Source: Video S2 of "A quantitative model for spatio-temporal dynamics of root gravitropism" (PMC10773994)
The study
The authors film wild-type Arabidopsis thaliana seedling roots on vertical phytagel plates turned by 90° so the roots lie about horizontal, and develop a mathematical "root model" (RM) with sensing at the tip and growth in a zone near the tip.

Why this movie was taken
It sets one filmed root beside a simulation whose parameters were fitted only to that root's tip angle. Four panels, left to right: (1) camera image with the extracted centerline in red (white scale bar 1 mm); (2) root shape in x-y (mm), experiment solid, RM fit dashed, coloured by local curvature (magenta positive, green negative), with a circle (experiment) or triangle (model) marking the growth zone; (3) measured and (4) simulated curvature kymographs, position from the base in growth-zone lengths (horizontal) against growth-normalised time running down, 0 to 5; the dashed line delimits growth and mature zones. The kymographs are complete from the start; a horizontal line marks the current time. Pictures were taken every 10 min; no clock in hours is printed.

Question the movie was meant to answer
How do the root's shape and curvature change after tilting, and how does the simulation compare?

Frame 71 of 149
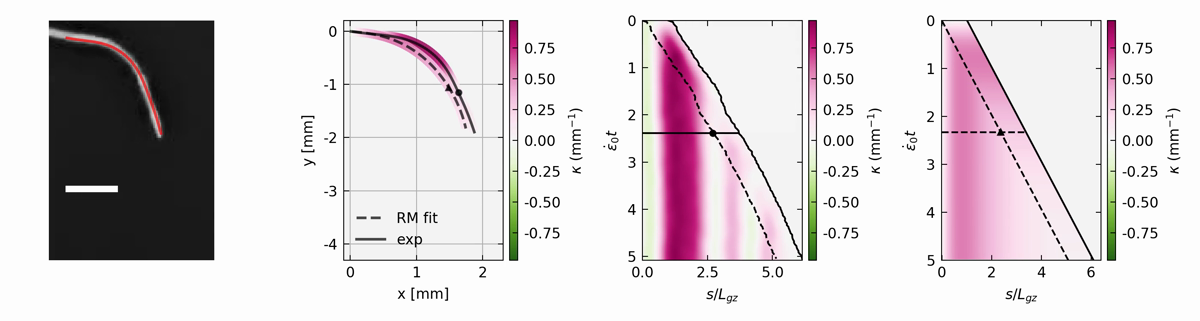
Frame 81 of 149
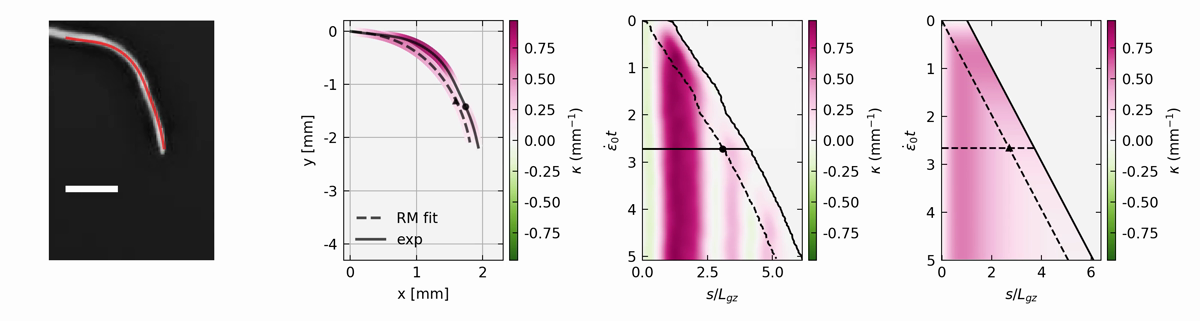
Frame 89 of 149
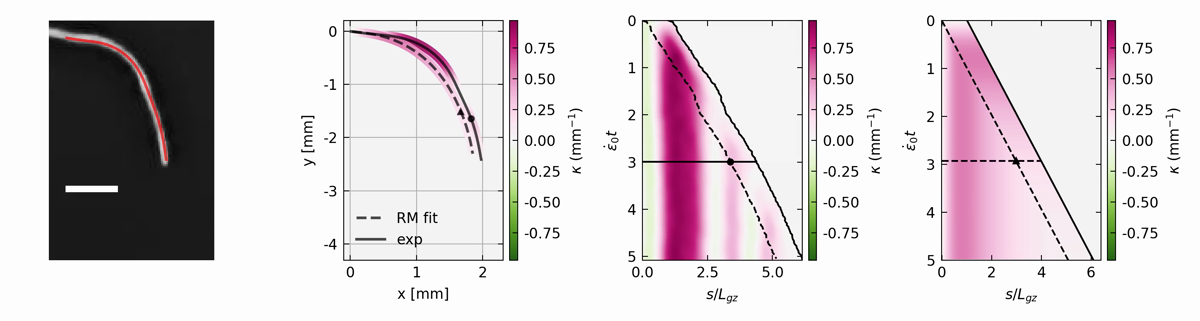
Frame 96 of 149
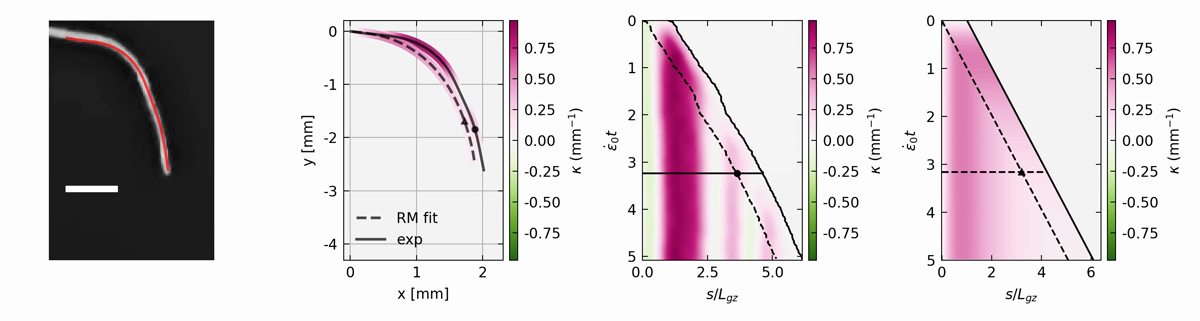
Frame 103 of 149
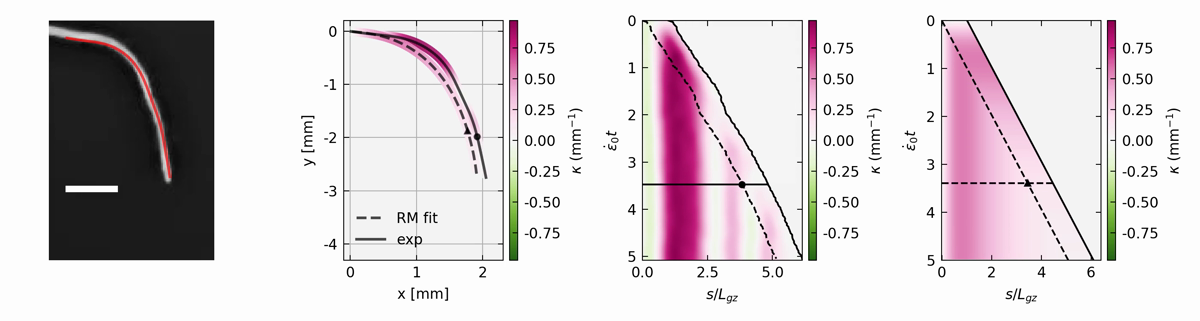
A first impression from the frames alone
Two later, separate downward corrections of similar size from different starting tilts. Frames: after the main bend the root makes two further bends of about 9° each, divided by flat or faintly reversed tissue, and both persist as vertical bands in the measured kymograph. The simulation has neither. The third starts from about half the tilt of the second yet turns the tip about as far, so the response is not simply proportional to tilt. Inference: delayed gravity feedback, nutation biased by gravity, gel contact or random flank differences could each produce this. With a root width of roughly 0.15 mm (general knowledge, not measured here), the third turn needs a flank difference of only a few percent of the elongation rate, so ordinary growth noise is a serious rival.

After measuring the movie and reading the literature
A tilted root turns down in three steps
After its main turn towards gravity, one filmed thale-cress root paused, bent by about 9–10 degrees, paused again and bent by about the same amount to reach vertical, although the fitted simulation turns smoothly; the paper plots these steps without discussing them, and ordinary waving of the root is a sufficient but untested cause.

The cause of these steps could not be tested: the evidence is two later bends in 1 of 1 filmed root, with no untilted or gel-free control, and the paper's other movie is a simulation.

What is seen is firm. After a main turn of about 60°, the root grows straight, bends, grows straight, and bends again to vertical. The measured kymograph gives later bends of 10.6° and 10.4° that hardly change once formed. The camera image shows the same without the kymograph: with the scale bar masked, the root runs at about 69°, then 81–82°, then about 81°, then 88–90°, on both edges. The tip pauses near 72, 80 and 89°, with noise below 1°. A refitted root model has no pauses, and the published simulation has no bands.

The inference that the response is "not simply proportional to tilt" is weaker. The turns are equal in size from tilts that differ twofold, but the third was slower: 0.5–0.85 of the second's rate per unit time, 0.65–1.14 per mm of growth, against a tilt ratio of 0.50–0.55. Proportional turning within each step is neither shown nor excluded. The pauses are what an uninterrupted proportional response does not explain.

Elongation halved during the first pause and recovered, on the traced line and at the camera tip; allowing for it reduces the misfit but leaves the later steps. Single feedback delays of up to 1.4 growth units improved the fit at best from 2.20 to 1.54° without a true pause in those checked. Random flank-growth noise at about the observed size gave two such steps in 1–3% of model runs and one in about 30–50%. That is unfavourable to plain noise, but the criterion was chosen afterwards.

Ordinary wandering nevertheless remains the best class. The paper's own figures show a root with a wavy older part (Fig. 1B) and faint bends of both signs already present at tilting (Fig. 2C), though handling could have caused these. Roots lay between lid and phytagel, and wild-type waving on gel is established. Against a universal effect, straight wild-type controls are also reported, and the average trajectory is smooth.

The paper already plots this root's steps in Figs 5A, 5B and S3 and comments only on non-uniform curvature. Fig. S4, apparently another root, has one later bend. This is a real, already plotted deviation in one root, of undetermined cause.

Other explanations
1. A threshold or otherwise non-proportional controller (about 15%). For: pauses at 17–19° and 8–10° of tilt, then similar turns. Against: the third turn was slower per unit time by all three estimators, in proportion to tilt by two; ambiguous per mm of growth. Reaching vertical also caps the third turn, so equal size may be coincidence.
2. Delayed gravity feedback alone (about 6%). Single-delay models with delays from 0.1 to 1.4 growth units were fitted; the best (0.6) lowered the residual from 2.20 to 1.54°, but for the delays 0.4–1.4 where it was measured the late turning rate never fell below about 0.9° per unit and no tip-angle maximum appeared, so no true pause and dip. Other forms of delay were not tested.
3. Variation of elongation rate alone (about 4%): explains part of the first pause only.
4. Tracing or smoothing artefact (about 2%): both camera edges show both later bends. The authors' smoothing may alter band width; the red line is visibly offset from the root near base and tip.
5. Light (about 8%): light came from above throughout, so negative root phototropism would add downward bias, but gives no reason for steps.

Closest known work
Nearest: PMC10773994 (source, opened) plots this same root's steps without discussing them; only the numerical description and rival tests are added here.
PMC9187721 (passages opened): Arabidopsis roots wave on gel over a range of tilts; friction and anchoring model. Same: repeated bends in surface-grown roots. Differs: sideways waving about the downhill direction, not two same-sign steps after a 90° turn.
PMC11579438 (passages opened): Col-0 and Ws-4 roots filmed every 10 min wave in both directions for about 25 h before skewing. Same: spontaneous angle oscillation in wild type. Differs: no 90° reorientation.
PMC3533921 (passages opened): commentary reporting waving in microgravity and that waving is largely surface-dependent.
PMC11706685 (passages opened): wild-type roots straight in vertical culture in darkness, mutants wavy; counts against strong waving as universal.
PMC9861679 (passages opened): static vertical controls did not develop tip curvature; also counts against it.
PMC8039511 (not opened; abstract only): statolith position and auxin theory.

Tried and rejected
Proportionality test: the first estimate (ratio about 0.5) looked clear, but other estimators and growth normalisation widened it to 0.5–1.1; no verdict. First kymograph decode masked dark magenta; replaced in a check. First noise simulation counted curvature humps in a model with uniform growth-zone curvature and found three or more almost never; it was a poor match to local curvature and was replaced by a tip-angle criterion. First camera edge trace was spoiled by the scale bar and mixed edges near the tips; repeated with that region masked. The plot panel's x and y scales appeared unequal, so no angles were taken from it. Fig. 5D outlines are too small for curvature measurement.

